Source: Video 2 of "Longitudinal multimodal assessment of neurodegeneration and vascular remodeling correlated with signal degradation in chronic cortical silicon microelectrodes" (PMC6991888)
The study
The authors follow blood vessels and neurons for many months in the cortex of adult male Thy1-YFP mice fitted with a glass cranial window, either with an implanted silicon microelectrode or with the window only, using optical coherence tomography angiography (OCT-A), two-photon microscopy and electrical recording.

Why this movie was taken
It is the example of the deep capillary maps, from a window-only (no electrode) animal under isoflurane. It is a single grayscale panel seen from above. Each frame is one imaging session: a maximum intensity projection of label-free OCT-A, about 300-400 µm below the window, montaged from three strips (about 1.5 × 1.5 mm, 2 µm per pixel). Bright signal comes from moving blood, not from a dye. Sessions were aligned by translation and rotation. The study's schedule was days 1, 4 and 8 after surgery, then weekly to 6 months, then monthly; no dates are printed, so frames may not be evenly spaced. Scale bar 200 µm.

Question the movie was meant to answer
Does the deep capillary network visible beneath a cranial window change over months, and if so where and how?

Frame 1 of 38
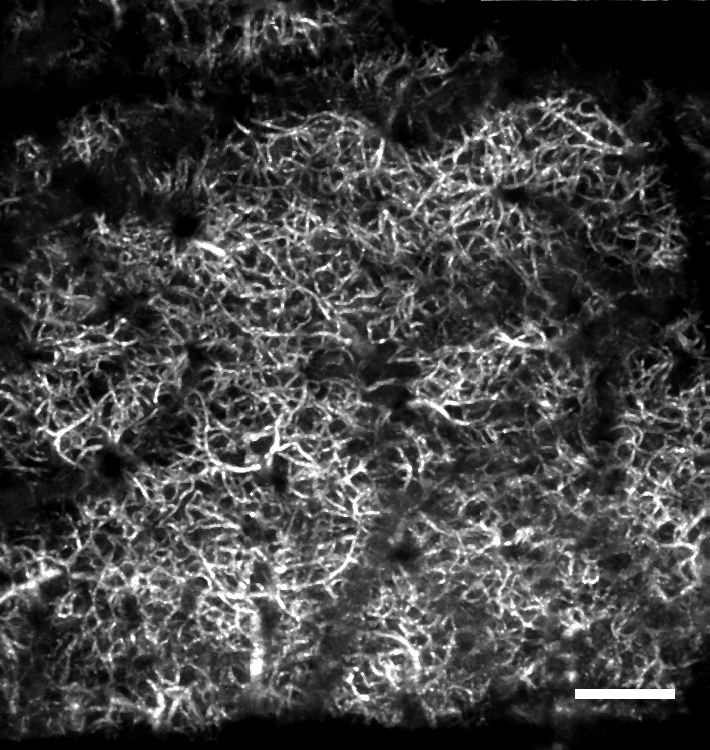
Red blood cells are moving through a dense capillary mesh about 300-400 µm below the window, probably around layers 2/3 to 4 of this mouse's cortex. In cortex generally, pial arteries send penetrating arterioles down into this mesh, and ascending venules drain it back to the surface. Endothelial cells, wrapped by pericytes and astrocyte endfeet, form the capillary walls, where oxygen and glucose pass to neurons. Adult capillaries are mostly stable, but a craniotomy can provoke inflammation and surface vessel growth. With no electrode here, the series asks what the window alone does to the deep bed over months.

In this first session, presumably soon after surgery, much of the bed is perfused: thin, looping segments interconnect around small avascular gaps of tissue. A few thicker, brighter segments are probably arteriole or venule branches feeding or draining the mesh. Perfusion looks uneven, with the mesh faint or missing along the anterior-or-posterior margins (orientation is not given) and in branching bands between well-filled territories. Those bands and the round dark spots probably lie beneath pial and penetrating vessels, whose blood shadows the tissue below, so they cannot yet be read as capillary loss. A stalled capillary would also go dark, since only moving blood gives signal.

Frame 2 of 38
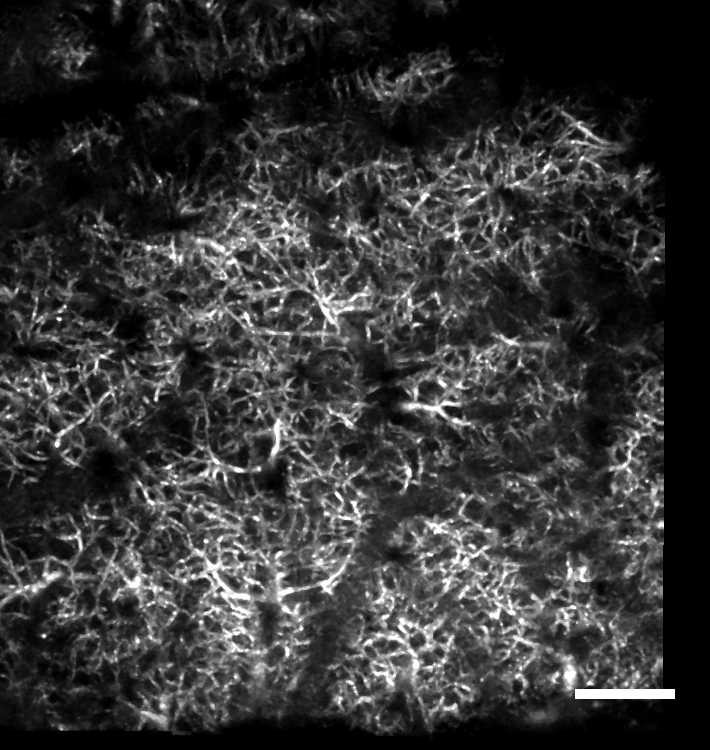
The deep bed keeps its basic plan between these two sessions, while flow signal shifts among its branches. The larger branches act as landmarks: the U-shaped vessel near the centre, the curved branch below it and the forked vessel beside the central dark gap all return in place, so the feeding and draining framework has held. The main dark bands and several round spots also recur in place, which fits shadowing by overlying vessels but would also fit a lasting local gap in perfusion.

Within this frame, a branching cluster above the centre now gives stronger signal, a short thick segment below the curved branch has largely faded, and the mesh beyond the forked vessel looks sparser. Red-cell flux probably varies between sessions, and brief stalls are known in cortical capillaries, but a slightly different depth or tilt could also swap segments in and out. One interval cannot establish sprouting or pruning. The blank strip at one side was not imaged, so it is not lost perfusion.

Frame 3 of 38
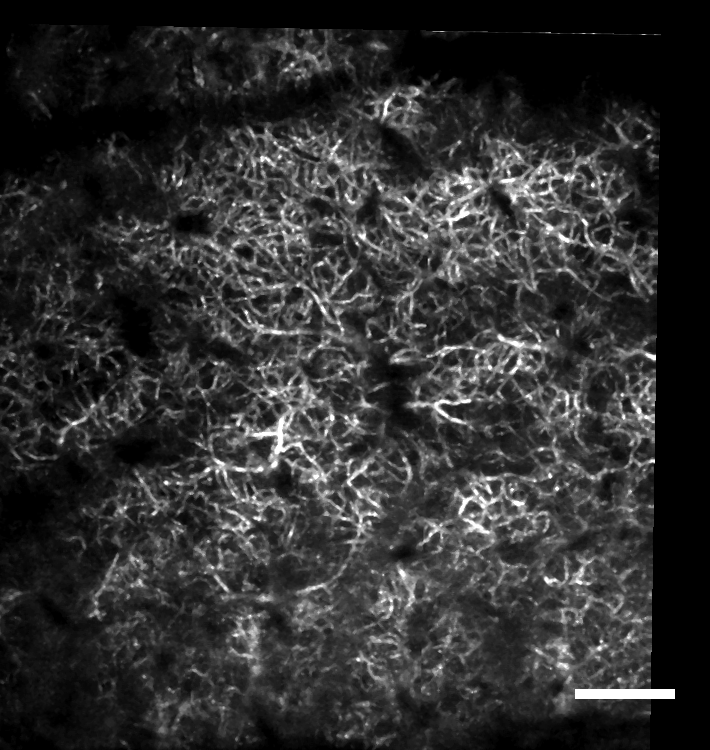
The deep bed now gives flow signal in a different regional pattern: the mesh on the far side of the U-shaped vessel holds its brightness and is crisper, while the mesh around and beyond the curved branch has dimmed by about a quarter and thinned. The larger framework holds, since the U-shaped and forked vessels return in place and the curved branch keeps its course, though its signal is weaker.

A change this broad, crossing many separate vascular territories, is unlikely to be capillary-by-capillary pruning. In the surface map of this animal from the same session, a dense tangle of fine vessels has appeared over that same side of the window. It is probably part of the meningeal inflammatory response to surgery, and it would scatter and absorb light above the dim mesh. A regional fall in flow or a tilted sampling plane remains possible.

Smaller shifts look reversible. The branching cluster that had strengthened is weaker again, and the sparse mesh beyond the forked vessel has refilled, so that earlier thinning was not lasting loss. A side branch joining the U-shaped vessel is now prominent, more likely a change in flow or sampled depth than a new sprout.

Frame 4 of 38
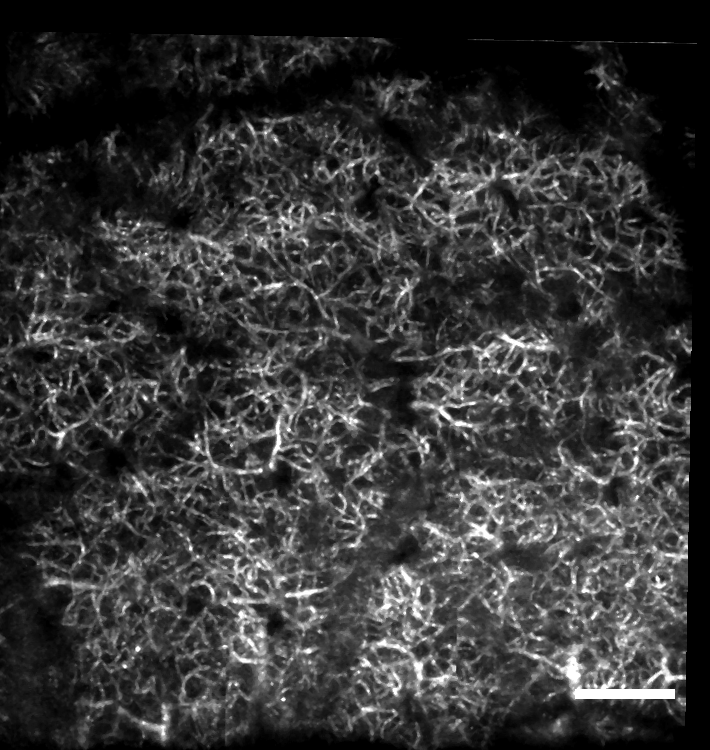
The deep bed now gives flow signal again across the territory that had dimmed: around and beyond the curved branch, small capillary loops are resolved where there was mostly haze, and the mesh on the opposite side of the U-shaped vessel is slightly dimmer than before. Such a broad recovery in one interval argues against the earlier dimming being widespread pruning, and regrowth of so many loops at once is unlikely. In the surface map of this animal, the coarse tangle of vessels over that side has thinned at the same session, so most of these capillaries were probably there all along beneath an easing meningeal reaction. A shift in the sampled plane or in flow may have contributed.

The U-shaped and forked vessels keep their positions, as do several dark spots. The side branch on the U-shaped vessel has faded, which weakens the case for a new sprout. The curved branch has lost most of its arc even as its surroundings brightened, so its flow may have fallen or it may lie outside the sampled depth. Only its return or continued absence will help tell a temporary change from loss.

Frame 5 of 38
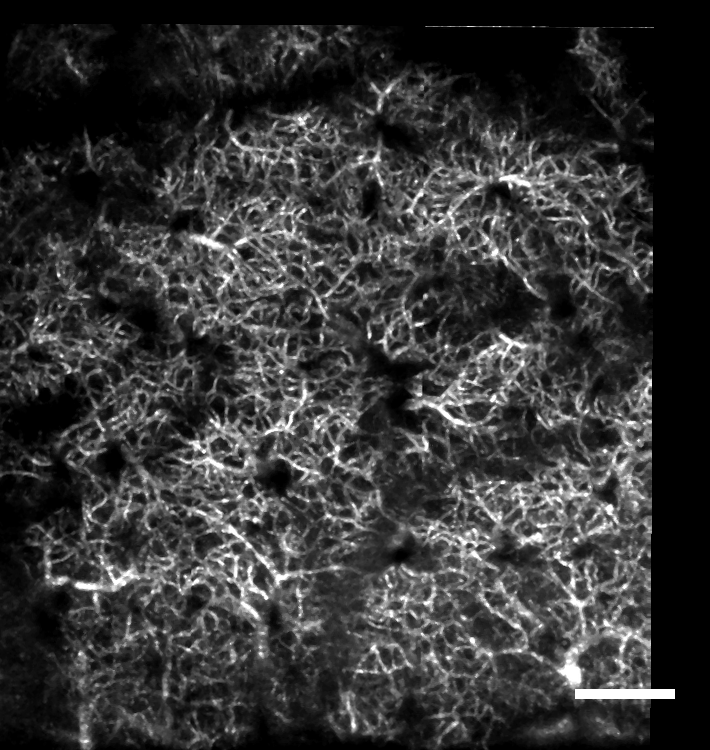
The deep bed remains widely perfused, but a different set of larger branches now carries the signal. The U-shaped vessel, a landmark until now, is no longer traceable, and fine mesh shows around a dark spot where its base ran. Below it, a long oblique branch with a side arm stands out, and the thick segment toward the lower left edge is stronger. Losing and gaining whole branches together, with capillaries still filled around them, fits a shift in sampled depth or tilt better than regression and new growth; rerouted flow remains possible.

The forked vessel and the bright hub near the lower right corner persist, the hub now with clearer converging branches. Several dark spots sit where bright branches meet or end, including one beside the forked vessel. That strengthens the idea that they mark penetrating arterioles or venules rather than lost capillaries, though flow direction cannot be read here. My earlier reliance on the U-shaped vessel as a fixed landmark was too confident.

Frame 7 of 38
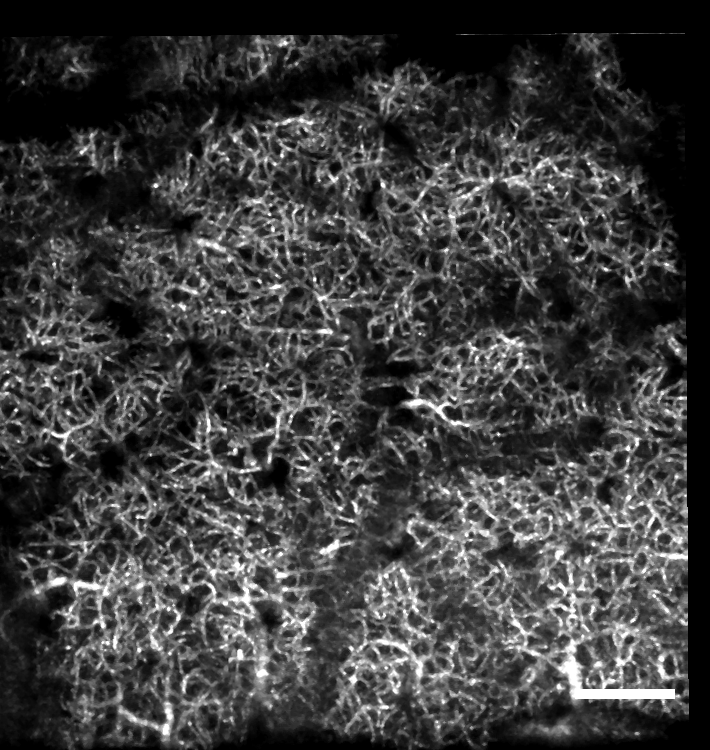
The capillary bed now shows flow as a denser, more even mesh, and the U-shaped vessel, untraceable two sessions ago, is back along its original course. Small closed loops are resolved across both lower territories, and a dark gap near the left margin now contains perfused segments, so that gap was not lasting loss. Over the same interval the long oblique branch fades out, and the vessels radiating through the upper right territory lose prominence. The forked vessel keeps its bright stem, but its upper arm has merged into the mesh.

The U-shaped vessel had therefore not regressed. Because it returns just as the oblique branch goes, with capillaries filled around both, the two probably lie at slightly different depths and the sampled slab has shifted back toward that of the first sessions. Clearer tissue or window could add loops but would not by itself hide the oblique branch. Widespread sprouting is unlikely, though local growth cannot be excluded.

Several round spots and the dark band beneath the forked vessel persist through this filling, which fits fixed shadows from overlying vessels.

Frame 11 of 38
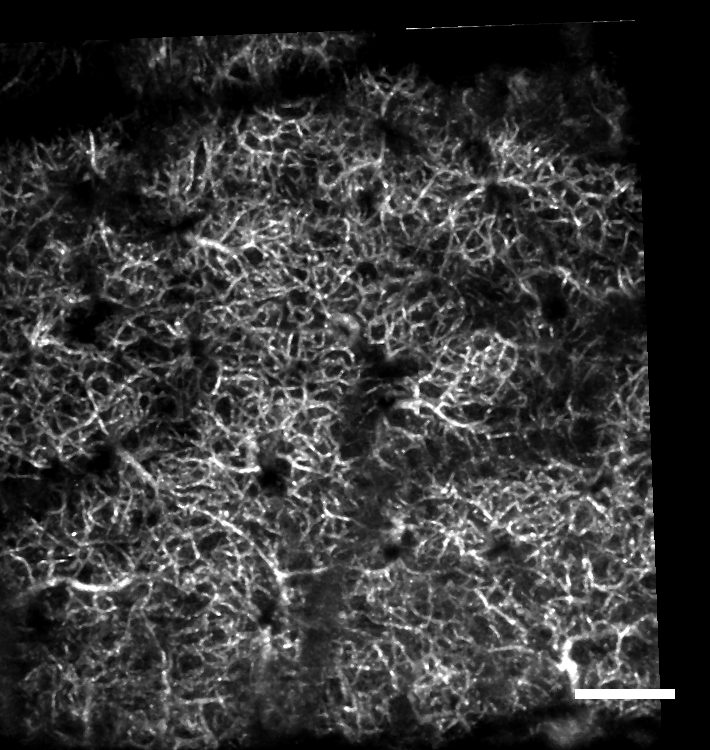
The capillary bed alternates between two recurring flow patterns rather than steadily losing or gaining vessels. Around the bright hub near the lower right corner, small loops stay dense for one session, thin out in the next, refill, then thin again now. In both sparse sessions the same arching branch stands out beside the hub. The long oblique branch with its side arm, which had faded as the mesh filled, is prominent again in the lower left territory, so its absence was not regression.

Thin loops and larger branches trading places, and then reappearing along the same courses, strengthens the case for small shifts in sampled depth over a largely stable network. Isoflurane depth, by changing arteriolar tone, may also alter capillary flux, but that alone would not readily hide the larger branches while the mesh is full. The forked vessel and several dark spots persist throughout. Individual capillary turnover could still be hidden beneath this variation.

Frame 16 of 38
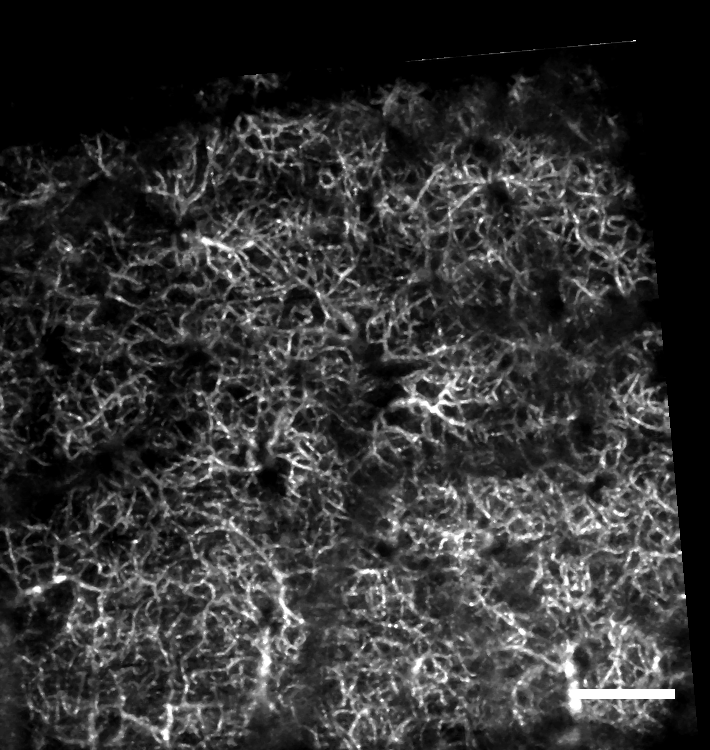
The deep bed keeps its vascular framework over these sessions, while the visible branches joining the hub near the lower right corner change in steps. The arching branch stays clear for two more sessions, even where surrounding loops are dense, then recedes. A long oblique branch reaches the hub from the other side and persists, partly broken up, as fine mesh fills where the arch ran. Pieces of that course showed flow earlier, so an existing vessel entering the sampled depth or gaining flow is more likely than a sprout. My two-pattern alternation was too simple, since the arch and dense mesh can coexist.

The forked vessel's stem persists, but its far loops change shape and the oval mesh beyond it is gone. Capillary signal also thins through much of the left territory, where the older oblique branch loses its upper part. Lower flux, scattering or tilt could explain this; only lasting absence would suggest pruning. Persistent dark bands still fit overlying-vessel shadows.

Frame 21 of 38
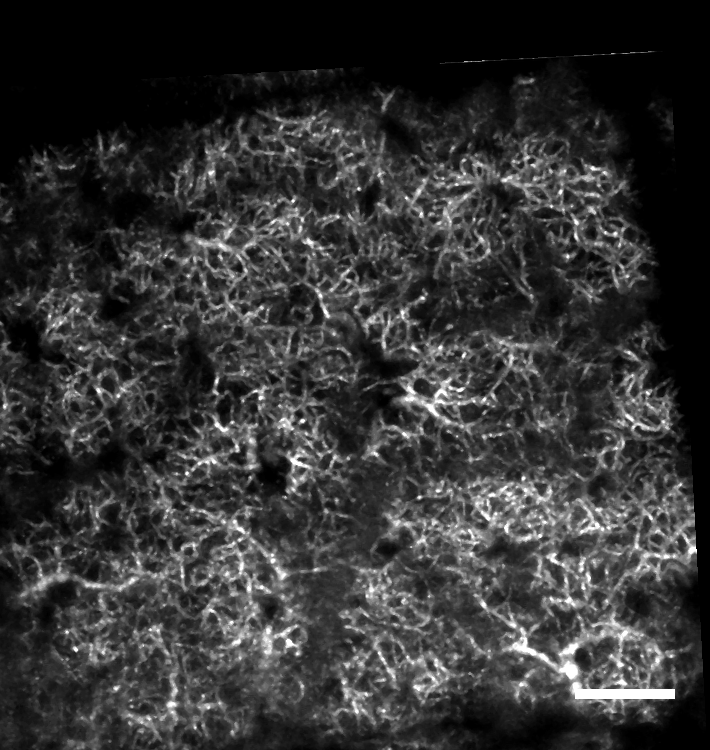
The deep bed keeps its plumbing while flow signal moves among the same branches. At the lower-right hub, the oblique branch weakens, the arch returns and stays clear for several sessions, then the oblique branch comes back strongly as the arch softens. Return along the old courses supports persistent vessels shifting in sampled depth or flux, rather than repeated regression and sprouting.

Capillary loops also refill much of the middle left territory, so the thinning there was largely not lasting pruning. Mesh near the lower margin is now hazier and the thick vertical segment there has faded; scattering or tilt is probable, but reduced flow is possible.

A dark patch above and beyond the hub, toward the imaged edge, recurs over these sessions and is now distinct. An overlying vessel that has widened or shifted relative to the bed could shadow it, but a local perfusion gap would look the same. The forked vessel's stem persists, and the dark gap beside it remains.

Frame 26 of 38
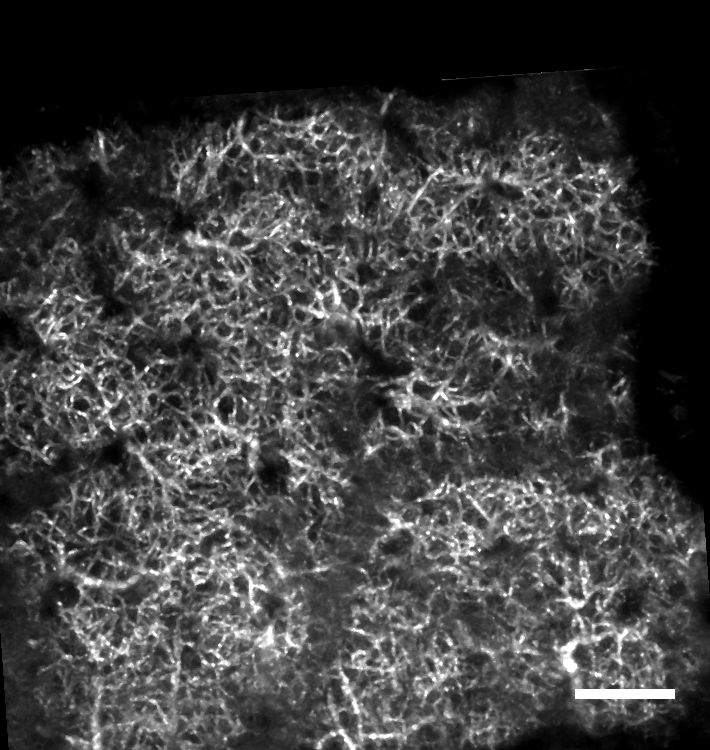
The deep bed now behaves differently in two places: flow signal fills in across the left and lower-left territories, while the margin beyond the forked vessel loses it. On the left, loops become dense and crisp and the haze near the lower margin clears. A pair of thick vertical segments stands out there, and the short segment below the curved branch's old course is only partly brighter, so its fading is not fully reversed. The hub's oblique branch dwindles unevenly and is now gone, in keeping with its earlier comings and goings.

The margin loss is more directional. A cluster of loops beyond the forked vessel thins over several sessions to a few fragments, as a dark border moves inward by roughly 60-100 µm and the neighbouring dark band broadens. Unlike earlier dimming, this has not yet reversed. In the surface map of this animal, a dark sheet with its own sparse vessels borders the pial network on this side, so bone or thickened dura growing in from the craniotomy edge probably attenuates the light; true capillary loss beneath cannot be excluded. The forked vessel's stem is also softer, so this may reach beyond the rim.

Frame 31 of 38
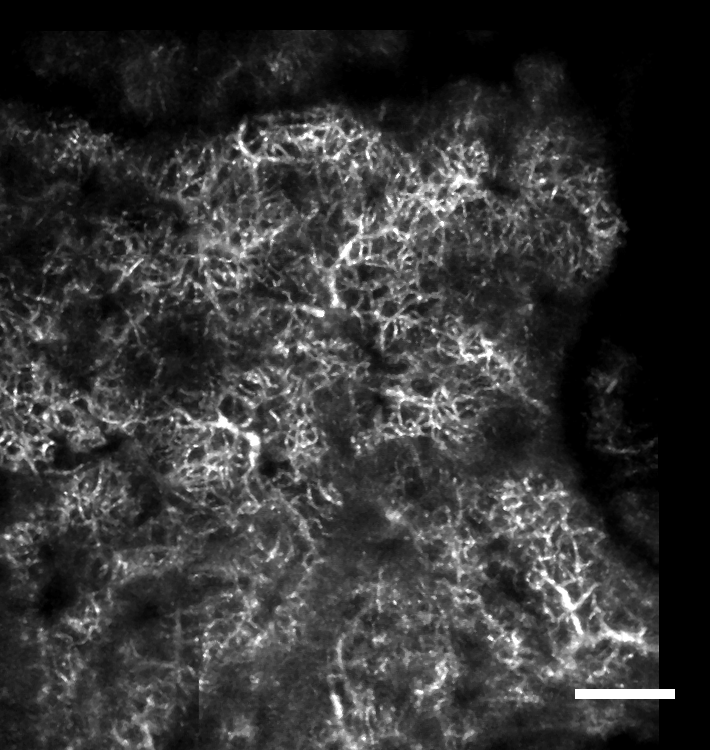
The deep bed holds dense flow for most of this interval, then loses signal abruptly across much of its breadth in the last session. Loops on the left and across the lower territories give way to haze and dark patches, while the hub's upright tree, its side arm and several other stout branches stay bright. Simultaneous pruning over so wide an area is unlikely. The surface map of the same session stays about as bright and sharp, so a clouded window is less likely than a shifted depth or reduced capillary flow. If sessions are now monthly, real loss has had more time to develop, so recovery is the test.

The edge beyond the forked vessel changes more gradually: its dark border moves inward by roughly 70-190 µm, furthest toward the hub and mostly before this dimming. Faint flow now shows on its far side, and the surface map shows a dim sheet with its own vessels there, so the border is probably the edge of overlying bone or dura rather than the end of perfused tissue. The forked vessel's nearby loops persist, which limits how far the margin loss extends.

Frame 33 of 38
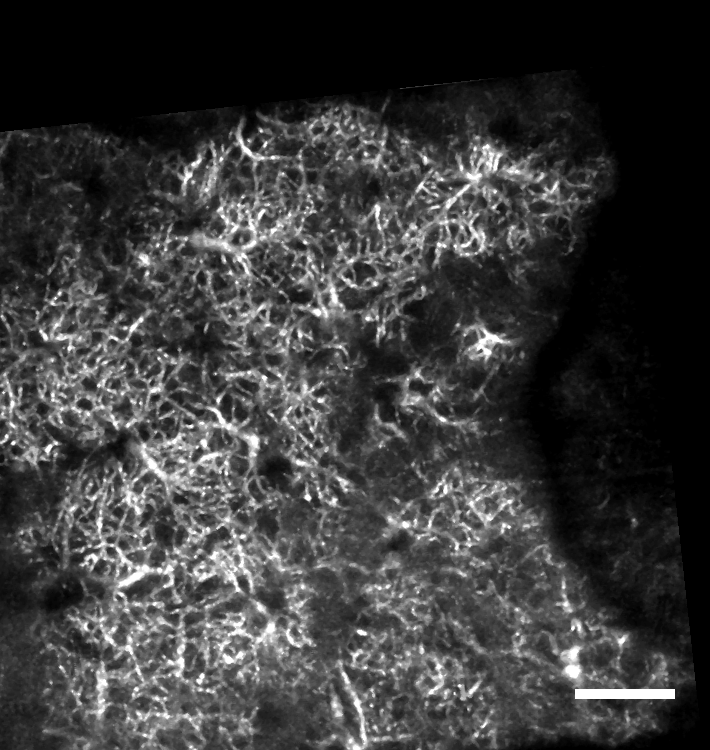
The deep bed passes the recovery test: one session after the broad dimming, dense flow returns across the left and lower territories and largely holds in the next. The fine pattern matches the one seen before the dimming, around persistent dark spots and the familiar bent branch, so most of these capillaries survived, hidden by a shift in sampled depth or by reduced flux. Rapid regrowth is unlikely. The hub's upright tree drops out as fine mesh appears, which favours a depth shift for that part.

The margin follows a separate course. Loops around the forked vessel are dense in the first of these sessions, then break into fragments and a bright star-shaped cluster in the next, while the dark border moves inward by roughly 60-130 µm over the interval. My earlier limit on the margin loss no longer holds. Encroaching bone or thickened dura probably shadows this tissue, since a sheet with its own vessels advances over the pial network in the surface map too, but local perfusion loss remains possible; one session cannot show whether it lasts.

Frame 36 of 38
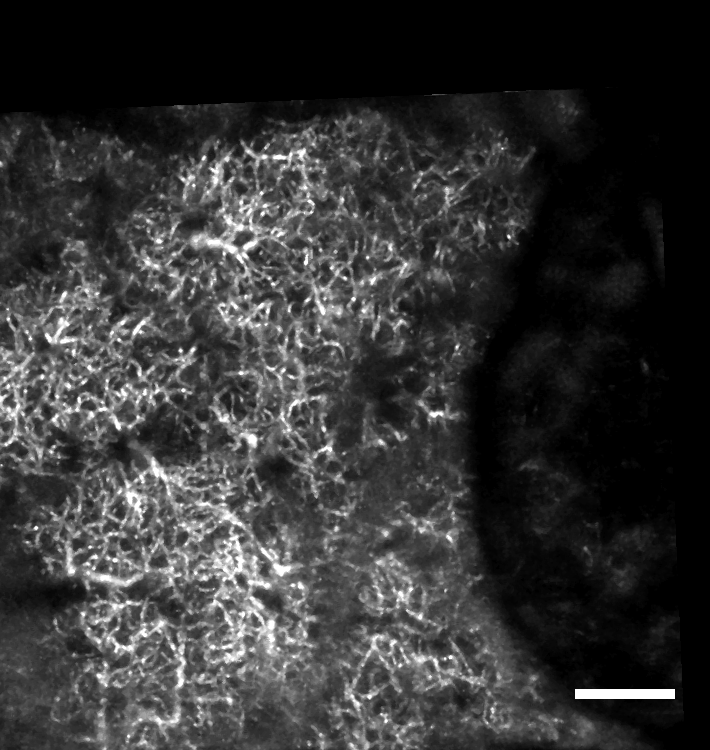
The margin loss now behaves as a lasting, advancing process, while the rest of the bed goes on flickering and recovering. The dark border moves inward in steps, by roughly 70-200 µm in all, furthest toward the hub. It forms a smooth arc that cuts across loops and territories alike. In the surface map, the edge of a sheet with its own sparse vessels lies within about 30 µm of this arc and cuts off the pial vessels as well, so the border is probably the rim of encroaching bone or thickened dura rather than retreat along one vessel's supply. Faint, blurred flow beyond it could come from attenuated cortex or from vessels in that sheet, and perfusion loss beneath remains possible.

Ahead of the border, the star-shaped cluster lasts one more session, then disappears, and the loops around the forked vessel stay sparse. The left and lower-left mesh blurs into haze in the next-to-last session but is sharper again in the last. Because that recovery does not reach the margin, poor session quality alone cannot explain the margin loss. Away from the margin, dense loop coverage persists, though this does not show that each capillary is the same.

